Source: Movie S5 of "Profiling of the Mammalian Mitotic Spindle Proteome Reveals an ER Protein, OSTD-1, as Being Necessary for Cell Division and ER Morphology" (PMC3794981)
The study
The authors took proteins found in isolated mammalian mitotic spindles, identified their C. elegans orthologs and tested them by feeding RNAi in embryos. One candidate, OSTD-1, the ortholog of RPN2/Ribophorin II (a trans-membrane endoplasmic reticulum protein of the OST complex, which acts in N-linked glycosylation), was followed up by live imaging.

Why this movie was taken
It is one of several ostd-1 RNAi examples filmed alongside a control, in strain TY3558. The mother worms were fed ostd-1 RNAi bacteria for 48 h; the embryo was dissected in Shelton's Growth Media and mounted on a 2% agar pad. TBB-2-GFP marks tubulin and GFP-HIS-11 marks histone (chromatin); both are GFP, so they appear together in one greyscale channel. Single panel, spinning disk confocal, cropped time series. Images were taken every 10 s; 120 frames would be about 20 min if none were dropped. No clock or scale bar is visible in the two frames checked.

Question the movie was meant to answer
How do the spindle and chromosomes behave in an early embryo depleted of OSTD-1?

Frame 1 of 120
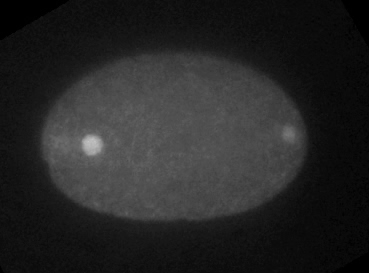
This is a one-cell *C. elegans* embryo, in which egg and sperm chromosomes begin in separate pronuclei. After meiosis, the sperm's centrosomes normally organise microtubule asters; dynein and microtubules bring the pronuclei together, the joined complex centres and rotates, and a bipolar spindle forms along the long axis. Cortical forces then pull the spindle toward the posterior, so the first cleavage is unequal. OSTD-1 belongs to the ER complex that attaches N-linked sugars to new proteins, so its depletion might affect the spindle through ER membranes or through glycoproteins needed for the eggshell, cortex or polarity. The movie tests whether chromosomes and spindle still behave normally without it.

The zygote is in interphase or early prophase, before pronuclear meeting. GFP-HIS-11 marks two compact, rounded nuclei near opposite ends, and neither a spindle nor a furrow is present. The brighter, inset nucleus is probably the oocyte pronucleus, and the fainter one near the opposite cortex the sperm pronucleus, though focus may account for the difference in brightness. That would make the brighter end anterior, and the haze beyond it may be an out-of-focus polar body. TBB-2-GFP is mostly diffuse, with faint fibrous texture but no clear asters, so centrosomal microtubule growth is still weak or outside this plane.

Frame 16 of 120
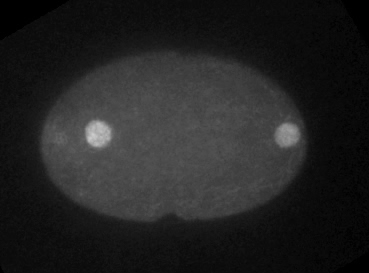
Both pronuclei are growing and preparing for mitosis, but they have not started to travel toward each other. Over about 150 s, the presumed oocyte pronucleus swells steadily, probably by importing nuclear proteins, including GFP-HIS-11, and expanding its envelope. Its chromatin turns from nearly uniform to grainy, which fits early prophase condensation. The presumed sperm pronucleus also becomes larger and brighter, now nearly matching its partner, though some of its early gain may be a shift into focus. It stays against the posterior cortex, and the oocyte pronucleus moves only slightly.

The cortex is now contracting. A small notch forms on one side near mid-length and persists, probably a shallow pseudocleavage furrow. In wild-type zygotes, this accompanies the anterior-directed actomyosin flow that establishes polarity, so contractility seems at least partly active here. With no spindle present, it is not cytokinesis. TBB-2-GFP shows faint fibres near the posterior cortex but no distinct asters, consistent with migration not having begun.

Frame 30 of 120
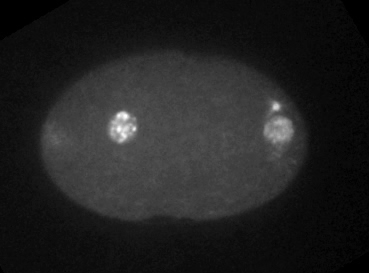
The pronuclei have begun migrating while their chromosomes condense. The anterior pronucleus moves toward its partner, covering roughly a tenth of the embryo's length in about 140 s. GFP-HIS-11 gathers from fine grains into bright clumps with darker gaps, clear prophase condensation. The posterior pronucleus comes slightly off the cortex and is coarsening too, but looks less condensed, perhaps partly because of focus.

TBB-2-GFP now reveals astral foci flanking the posterior pronucleus, one compact and bright, the other fainter and probably out of plane. This supports its identification as the sperm pronucleus: its duplicated centrosomes have separated and are probably recruiting γ-tubulin and nucleating more microtubules. In wild type, dynein at the oocyte pronucleus's envelope pulls along these microtubules; that probably drives this approach, perhaps with help from cytoplasmic flow. The first cortical notch broadens and becomes shallower, but a small second one appears opposite it, so the pseudocleavage constriction probably encircles the cell and is still active. Centrosome separation and early migration therefore proceed despite ostd-1 RNAi.

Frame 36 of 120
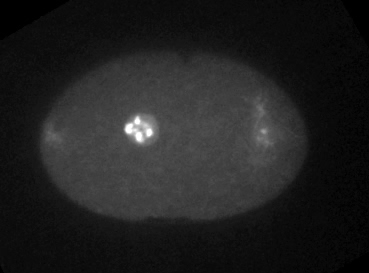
The oocyte pronucleus advances in a sudden step as its chromosomes reach late prophase. It covers about 7% of embryo length in 60 s, but only about 3% in the first 50 s, the earlier slow pace; the rest comes in the last 10 s. Such a jump could be the first firm capture of sperm astral microtubules by dynein, though a dropped frame could exaggerate it. GFP-HIS-11 collapses from many clumps into four or five thick bodies in this plane, probably individual condensed chromosomes of the haploid six. They lie toward the trailing side of a still-rounded nucleoplasm, so the envelope is probably intact.

TBB-2-GFP fibres splay more widely from the sperm asters, which shift off the posterior cortex; the sperm pronucleus fades mainly because it leaves focus. The pronuclei remain nearly half the embryo apart.

The cortical notch opposite the first one deepens, is sharpest about 30-50 s into this interval, and then begins to relax. Two facing notches support an encircling pseudocleavage furrow, so cortical contractility outlasts the start of migration.

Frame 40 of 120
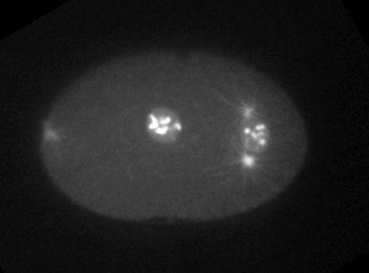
The two pronuclei are now closing quickly, with condensed chromosomes in both. The oocyte pronucleus barely moves for the first 10 s, then covers about 8% of embryo length in the next 30 s, well above its earlier average. TBB-2-GFP resolves two asters on opposite sides of the sperm pronucleus, set slightly toward its anterior face, with long fibres reaching toward the approaching partner. Part of their brightening is a return to focus, but such fibres would give oocyte-bound dynein more track, probably explaining the acceleration. The sperm pronucleus and its asters also edge anteriorly.

GFP-HIS-11 shows short rods in the oocyte pronucleus and discrete bodies in the sperm pronucleus, so the latter's earlier, less condensed look was probably mostly focus. Both nucleoplasms remain rounded and distinct from the cytoplasm, suggesting that neither envelope has broken down. Centrosome placement and chromosome condensation show no obvious defect so far, but the pronuclei remain well apart in late prophase.

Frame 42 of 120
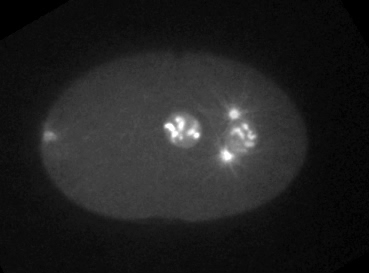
The pronuclei are now being drawn together from both sides, and the sperm-derived centrosomes are moving with them. The oocyte pronucleus advances about 7% of embryo length and the sperm pronucleus about 5% the other way, so the gap between their surfaces falls from about a quarter of the embryo to a tenth. Most of this happens in the second 10 s step, though a dropped frame could exaggerate the jump.

The TBB-2-GFP asters lead the sperm pronucleus and now flank its anterior face, one further forward. Dynein on the oocyte pronucleus probably pulls on their microtubules, drawing the two sides together; microtubules pushing on the posterior cortex, or cytoplasmic dynein pulling the asters toward the centre, could also help.

GFP-HIS-11 still marks condensed rods within two rounded nucleoplasms, so both envelopes are probably intact. The approach is heading for a meeting in the posterior half, as in wild type, so the capture machinery appears to work despite ostd-1 RNAi.

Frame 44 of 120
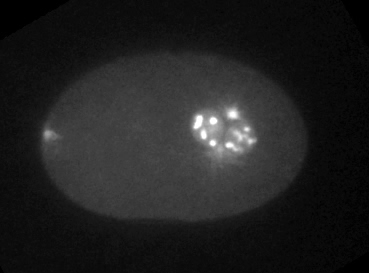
The pronuclei have met, and the oocyte pronucleus did essentially all of the final travelling. It covers about 7% of embryo length in the first 10 s and only about 3% in the next 10 s as it reaches its partner, while the sperm pronucleus hardly moves. This is what dynein reeling the oocyte pronucleus along astral microtubules should look like, stopping once it is docked.

They meet about 70% of the way toward the posterior, much as in wild type. One TBB-2-GFP aster sits at the junction between them; the other blurs there, probably because it has tilted out of focus rather than lost microtubules.

GFP-HIS-11 marks compact, well-separated chromosomes, those of the oocyte mostly near the nuclear periphery. A dark seam and two faint nucleoplasms suggest that both envelopes still hold. Meeting with condensed chromosomes is also normal in wild type, so nothing here shows that migration lags the cell cycle. The pseudocleavage notch has nearly flattened. Centration and rotation have yet to appear.

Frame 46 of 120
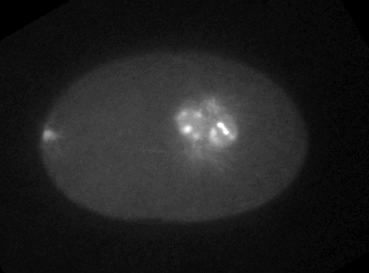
The docked pronuclei now move as one unit, beginning centration. The complex shifts about 6% of embryo length anteriorly in 20 s, slightly faster in the first 10 s, bringing the junction from about 70% to just over 60% of the way to the posterior. Both pronuclei keep their spacing, as expected if they are tethered to a shared pair of centrosomes. In wild type, dynein anchored on cytoplasmic organelles pulls along astral microtubules; longer anterior microtubules engage more motors, so the asters move toward the centre. That probably happens here too, so this force appears to survive ostd-1 RNAi.

Rotation has not clearly begun: the TBB-2-GFP asters still flank the junction, on an axis almost crosswise to the embryo. Their fading, and that of several chromosomes, is probably loss of focus. GFP-HIS-11 still marks condensed bodies, including a rod in the sperm pronucleus, within two distinct nucleoplasms, so nuclear envelope breakdown is probably still ahead.

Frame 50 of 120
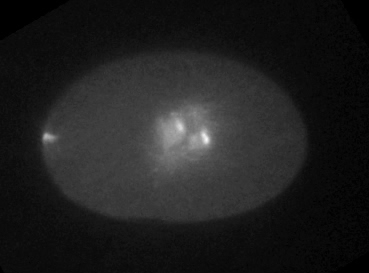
Centration continues, and the centrosome axis is probably starting to rotate. The docked pronuclei creep anteriorly for about 30 s, then advance about 5% of embryo length in the last 10 s, though a dropped frame could exaggerate that jump. Their junction is now just past mid-embryo, so the centring force still works after ostd-1 RNAi. The TBB-2-GFP asters remain on opposite sides of the complex, but the line between them tilts modestly, the leading aster moving farther anteriorly. The diffuse asters make this angle approximate, and most of the turn toward the long axis is still needed.

The nuclear envelopes are probably still closed. Both nucleoplasms look less distinct in the final step, but the asters and chromosomes blur with them, so the complex has most likely moved out of the focal plane. Neither nucleoplasm loses its excess of GFP-HIS-11 over the cytoplasm, as it would if soluble histone were escaping. The chromosomes remain condensed and in two separate groups, with no metaphase plate or spindle yet.

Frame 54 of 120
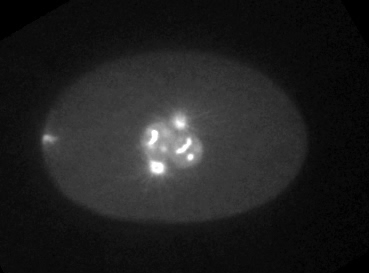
The docked pronuclei have essentially finished centring, but the centrosome axis has not finished rotating. Their junction moves from about 56% to 49% of the way toward the posterior, creeping steadily over the last 20 s. The return to sharp focus shows two TBB-2-GFP asters at opposite ends of the junction, still roughly 60° from the long axis, with no clear turning over those 20 s. In wild type, dynein-dependent pulling on astral microtubules usually aligns this axis around nuclear envelope breakdown. In the study's control embryo the axis was already down to about 40° while both nucleoplasms were still visible, so rotation looks somewhat late here, with one embryo on each side.

Both nucleoplasms are round, separate and brighter than cytoplasm, so the envelopes still retain soluble GFP-HIS-11. Chromosomes are thick rods in two sets, not gathered on a plate, as expected while envelopes exclude spindle microtubules. The anterior aster becomes bright with a darker core, probably dense tubulin around the centrioles in a maturing centrosome.

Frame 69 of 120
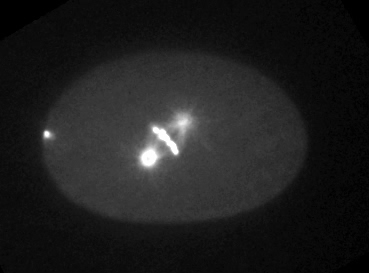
The zygote has entered mitosis and built a bipolar metaphase spindle that is still misaligned with its long axis. The nucleoplasm stays brighter than cytoplasm for about the first 50 s, dims, and is nearly gone by 100 s, so the envelopes have become permeable and soluble GFP-HIS-11 has escaped. Microtubules can then reach the chromosomes: still scattered at about 100 s, they gather within 30 s and form one tight plate 20 s later. Both parental sets thus congress, probably through kinetochore attachments and motor forces, which appear to work after ostd-1 RNAi.

Positioning lags behind. The pole-to-pole axis turns only from about 60° to just under 50° from the long axis, and the spindle sits slightly anterior to mid-embryo. In the study's control embryo the spindle was only about 15-20° off when its plate formed, so alignment is late here by that comparison. Weak cortical pulling could explain this, as could a steric or polarity problem. The poles look only a fifth of the embryo's length apart, though the blurred posterior aster suggests tilt, which would shorten the projection.

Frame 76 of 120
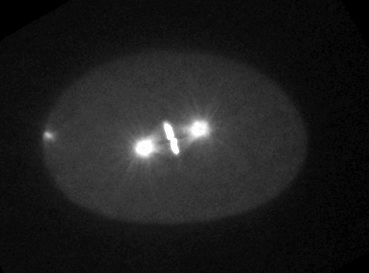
The metaphase spindle is now swinging into line with the embryo's long axis while its chromosomes stay on one plate. Its axis turns slowly for about 40 s, from just under 50° to about 40°, then faster, roughly 7° every 10 s, to about 20°. The GFP-HIS-11 plate briefly bends, straightens and turns with the poles, so the kinetochore microtubules probably hold it firmly. No sister separation is visible.

Torque probably comes from dynein at the cortex, held by GPR-1/2 and LIN-5 in wild type, pulling on astral microtubules. The TBB-2-GFP asters do become more distinct, but the posterior one also returns to focus, so the spindle is levelling out; this probably explains much of the slight increase in pole spacing. The spindle's centre shifts posteriorly by only about 2% of embryo length.

This late correction argues against a lasting loss of pulling or a lasting steric block and fits delayed alignment. The study's control embryo was within about 6° of its axis some 40 s after its plate formed; here 20° remain after 70 s.

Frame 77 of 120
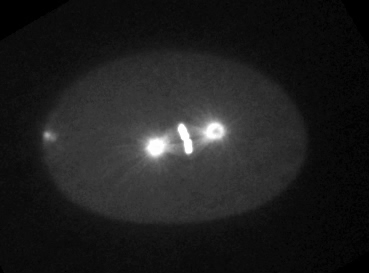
The metaphase spindle is now shifting toward the posterior as a unit, the displacement that normally makes the first cleavage unequal. Its centre moves about 5% of embryo length in this one step, from about 50% to 55% of the way to the posterior, while the cell outline and the probable polar body stay put. That is fast for a metaphase spindle: in the study's control embryo the same stretch, from mid-embryo to about 56%, took about a minute. A missing frame could exaggerate the speed here but hardly by that much.

Both poles travel posteriorly, the posterior one slightly farther, so pole spacing grows only about 1% of embryo length and the tilt eases from about 19° to 15°. The GFP-HIS-11 plate stays single and midway between the poles, so anaphase has not begun. In wild type, posteriorly enriched GPR-1/2 and LIN-5 let cortical dynein pull harder on that side; the direction here suggests that this asymmetry survives ostd-1 RNAi.

The posterior centrosome now shows a TBB-2-GFP ring around a dark core, probably because it has come into focus.

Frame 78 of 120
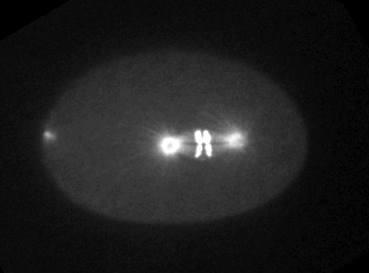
The zygote has entered anaphase: the sister chromatids have split and the spindle is lengthening. The single GFP-HIS-11 plate becomes two parallel sets, with matched gaps and no lagging chromatin visible in this plane. Separase has probably cut cohesin after APC/C activation, so chromosome attachment and the release of cohesion both appear to work after ostd-1 RNAi.

The sets part by about 3% of embryo length, and the poles by a similar 2-3%, while chromosome-to-pole distances barely change. Separation therefore comes mainly from spindle elongation (anaphase B), as is typical of this embryo.

The posterior pole travels about 8% of embryo length and the anterior pole follows by about 5%, taking the spindle's centre from 55% to about 61% of the way to the posterior. Stronger posterior cortical pulling would explain this. The sister sets have only just parted, so little time can be missing from this step and the fast displacement is probably real. The tilt falls from 15° to about 4°, so the late alignment is corrected by early anaphase. The posterior TBB-2-GFP aster broadens and dims, probably through defocus, though cortical forces may also be starting to stretch its centrosome.

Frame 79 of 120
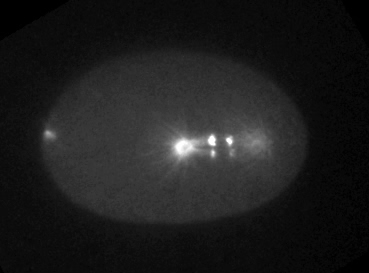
Anaphase continues, and the spindle is being hauled unusually far toward the posterior as it lengthens. The GFP-HIS-11 sets move from about 3% to 6-7% of embryo length apart, with no chromatin bridge in this plane. The poles separate by a similar 3-4% and chromosome-to-pole distances stay about the same, so elongation accounts for essentially all of the segregation.

Both poles again move posteriorly, by about 8-9% (posterior) and 5% (anterior) of embryo length. The spindle's centre reaches about 68%, and even the anterior pole has passed mid-embryo. In the study's control embryo the centre never went beyond about 60%, so this displacement exceeds the normal posterior bias, at least by that one comparison. Weak anterior cortical pulling would fit, as would stronger posterior pulling or faulty polarity.

The posterior TBB-2-GFP aster spreads into a faint, broad halo, mostly from defocus, though cortical dynein may also be stretching its centrosome. No cleavage furrow is visible yet.

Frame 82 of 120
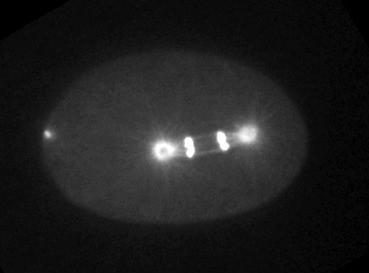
The anaphase spindle has overshot toward the posterior and now recoils while it keeps elongating. Its centre reaches about 71% of the way to the posterior, then returns to 67% and 63% over two 10 s steps, while the cell outline stays fixed. The excessive posterior bias is therefore transient. The study's control spindle also drifts back during anaphase, but from a peak near 60%, so it is the size of the excursion that stands out. Recoil suggests a changing balance of pulls, perhaps posterior motors detaching while anterior or centring forces recover. The posterior pole also swings sideways, tilting the spindle to about 11°; this resembles wild-type anaphase rocking, but one swing cannot establish oscillation.

The GFP-HIS-11 sets part from 6-7% to about 13% of embryo length and the poles from about 28% to 32%, so elongation still drives most segregation. TBB-2-GFP fibres span the chromatin-free midzone, and no bridge is visible. The posterior aster returns as a compact ring about 20 s into this interval, so its earlier halo was mainly defocus; by the end the anterior aster shows the clearer ring. No furrow has formed yet.

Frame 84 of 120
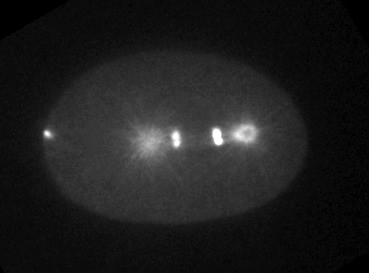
Anaphase B continues, now driven almost entirely by the anterior half of the spindle. The anterior pole moves about 5% of embryo length anteriorly in 20 s while the posterior pole hardly moves, so the poles part from about 32% to 37% and the spindle's centre recedes from 63% to about 59%. Anterior cortical pulling therefore seems available after ostd-1 RNAi, weakening my idea that it was lacking. The anterior pole also swings sideways, mostly in the first 10 s, cutting the tilt to about 5°; this fits rocking, but only weakly.

The GFP-HIS-11 sets reach about 16% apart with no bridge visible, and neither moves closer to its pole. The posterior TBB-2-GFP centrosome opens into an oval ring, perhaps stretched by cortical pulling. The anterior aster's dimming and fading midzone fibres may be defocus or early microtubule loss. No furrow yet.

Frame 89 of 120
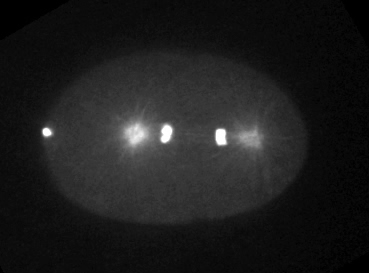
The zygote is in late anaphase, and the outward drive is shared by both spindle halves, though still more by the anterior. Over 50 s the poles part from about 37% to 44% of embryo length, the anterior one moving about three times as far, so the spindle's centre eases to about 57% of the way to the posterior. The GFP-HIS-11 sets separate steadily from 16% to 21%, with no bridge visible and no approach to their poles: still anaphase B.

The tilt passes through zero to about 2–3° the other way, mostly between 10 and 20 s. This gives modest support to rocking by opposing cortical pulls.

The posterior TBB-2-GFP ring breaks into a broad, flat-edged patch, probably cortical dynein tearing at weakening pericentriolar material, as in wild type, although focus also shifts. Midzone fibres are visible between the sets, so their earlier fading was mostly defocus. The cortex on one side, level with the midzone, looks faintly irregular near the end, possibly the start of furrowing.

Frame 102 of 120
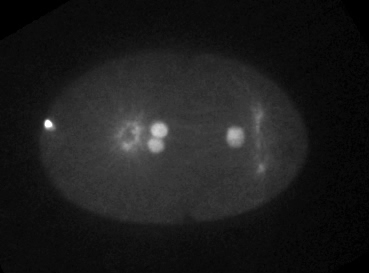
The zygote has left mitosis and is rebuilding nuclei, and a weak cleavage furrow has started. GFP-HIS-11 changes from compact chromatin to larger, dimmer, rounded bodies, mainly after the first 60 s, as expected when chromosomes decondense and envelopes re-form. Two bodies form anteriorly and one posteriorly; the study's control embryo has one round nucleus at each end. The anterior pair are probably separate maternal and paternal nuclei, known in other work to follow delayed or defective envelope breakdown (PMC7544505); a second posterior one could be hidden in depth.

The poles reach about 49% of embryo length apart by 90 s and stop, while the nuclei keep separating, from 21% to 29%, now closing on their centrosomes. The TBB-2-GFP asters fade as microtubules disassemble. The posterior centrosome flattens into a crosswise bar about a quarter of embryo length, probably stretched by cortical dynein, with bright ends that may hold separated centrioles.

Notches form on both sides, clear about 150 s after anaphase onset, against about 90 s in the control. One then closes at the surface, leaving only a faint darker line beneath it, and the other stays shallow. Either ingression is stalling, or a thin infolding continues that tubulin and histone cannot show. Midzone fibres stay spread in parallel, whereas the control's were squeezed into a tight bundle by now, so little constriction has reached the centre.

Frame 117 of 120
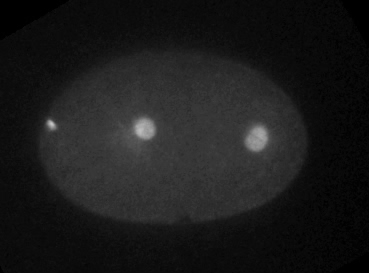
The zygote is in interphase, its nuclei growing and moving apart, while the midzone between them is pushed aside. For about 100 s the TBB-2-GFP midzone fibres persist but bow progressively toward the cortex that keeps its notch, by about a tenth of the embryo's width, before fading. A furrow growing mainly from the opposite side would do this. A faint darker line runs inward from that side's closed notch, weak for a time and clearer near the end. One-sided ingression is normal in this zygote (PMC12013513), and in another ostd-1 RNAi embryo of this study the midzone bundle arches even more strongly. Slack or buckling of dying midzone microtubules could look similar.

The posterior nucleus moves posteriorly by about 8% of embryo length and the visible anterior one anteriorly by about 5%, widening the gap from 28% to 42%. Both enlarge, probably by nuclear import. By about 130 s a dark seam crosses the posterior GFP-HIS-11 body, suggesting two appressed nuclei, which would mean parental sets packaged separately at both ends, or a folded envelope. The second anterior nucleus blurs and vanishes, probably leaving focus; fusion is not visible.

The posterior bar fades within about 100 s, and the anterior ring breaks into patches, then haze, as centrosomes disassemble and partly leave focus. No open cleft separates the nuclei about 6.5 min after anaphase onset, unlike the control, but an unlabelled membrane could still lie between them.

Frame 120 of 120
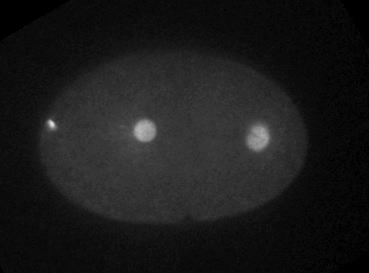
The embryo ends the movie in interphase with its nuclei apart, and little else changes in these 30 s. The anterior and posterior nuclei stay about 42% of embryo length apart and hardly grow, so their outward movement has essentially stopped. The only TBB-2-GFP structure is faint, fluctuating haze beside the anterior nucleus, which suggests few microtubules remain to move them.

The seam in the posterior GFP-HIS-11 body persists as focus shifts, so it is a real boundary. Two appressed nuclei, probably maternal and paternal sets wrapped separately, now look somewhat likelier, though a deep envelope fold would look similar.

About 7 min after anaphase onset the open notch is still shallow and one-sided. From the opposite cortex a faint darker line reaches inward to about the level of the nuclei, possibly a thin infolded membrane; nothing shows whether it crosses the cell. The cell also fills its shell without a visible gap, whereas the study's control shows a clear space and shell outline. Loss of that space lets the membrane stick to the shell and is linked to cytokinesis failure in other eggshell mutants (PMC5603424). So in this ostd-1 RNAi embryo the spindle aligned late but segregated its chromosomes without a visible bridge, while furrowing was weak, late and probably one-sided; whether cytokinesis completed or failed cannot be told from tubulin and histone alone.

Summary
In the one-cell *C. elegans* embryo, microtubules and motors unite the parental pronuclei, align the spindle and segregate the chromosomes. Here, pronuclei grew and condensed, pseudocleavage notches formed on both sides, and sperm-derived asters became visible by about 4:50. Astral microtubules, probably with dynein, drew the pronuclei together by about 7:10 and centred them by about 8:50. The envelopes became permeable, and both chromosome sets formed one plate by about 11:20, on a spindle still nearly 50° off the long axis. The spindle aligned late, moved posteriorly and entered anaphase at about 12:50. It overshot to about 70% of embryo length from the anterior end, then recoiled while anaphase B elongation separated the chromosomes without a visible bridge. From about 15:50, nuclei re-formed, two of them side by side anteriorly, and moved apart as the asters disassembled. Furrow notches appeared late and stayed shallow; between about 17:10 and 18:40 the midzone fibres bowed toward one side, probably pushed by a one-sided furrow. By 19:50 one shallow notch and, opposite it, a faint darker line remained. Plasma membrane is unlabelled, so neither completed nor failed cytokinesis is shown.

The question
The movie answers partly. In this ostd-1 RNAi embryo, the pronuclei approach one another with condensed chromosomes (frame 42), and a bipolar spindle gathers them on one plate (frame 69). Sister chromatids separate through spindle elongation, without bridges in the imaged plane (frames 78–89), at much the same pace as in the study's control embryo. Core assembly and segregation therefore work. Positioning differs: the control spindle was about 15–20° off axis when its plate formed and aligned about a minute before anaphase, whereas this one was nearly 50° off and still about 15° off just before anaphase. The control's spindle centre peaked near 60% of embryo length, against about 70% here. After mitosis, the control had one round nucleus at each end and deep furrows on both sides, neither of which is seen here. The comparison is one embryo against one, in one focal plane, and knockdown is unmeasured.

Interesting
1. *Separate parental nuclei.* Two bodies appear anteriorly around frame 102, and a seam crosses the posterior nucleus to frame 120. Another ostd-1 RNAi embryo of this study has paired posterior nuclei; the control has none. When envelope breakdown is delayed or defective, maternal and paternal sets end up in paired nuclei (PMC7544505), so ER or envelope defects may act here. Confidence is moderate to high for two anterior nuclei, moderate for their being parental sets, and low to moderate posteriorly, where a fold could look similar. Test with z-stacks, a lamin or nucleoporin marker, and differently labelled parental chromatin.

2. *Weak, one-sided or hidden furrowing.* Notches are clear about 150 s after anaphase onset (about 90 s in the control), one closes at the surface, and the midzone then bows away from that side. In a membrane-labelled ostd-1 RNAi embryo of this study, a thin partition grows mainly from one side with almost no surface cleft and later regresses, so the same could be hidden here. This embryo also shows no space inside its shell, unlike the control; in other mutants, loss of that space is thought to let the membrane stick to the shell and spoil cytokinesis (PMC5603424). OSTD-1 loss could act through eggshell glycoproteins, membrane supply or contractility. Confidence is moderate for one-sided ingression and low for final failure. Test with membrane and NMY-2 markers, longer filming, and an eggshell permeability dye.

3. *Spindle overshoot and recoil.* The spindle's centre moves from about 50% to 70%, then back to about 57% (frames 76–89). The control also drifts back during anaphase, but from only about 60%. Cortical pulling may be poorly balanced, perhaps through altered polarity. The motion is clear, and the steady parting of the sister chromatids makes missing frames an unlikely explanation; its cause is uncertain. Test with laser severing of the spindle, PAR-2 and GPR-1/2 imaging, and gpr-1/2 co-depletion.

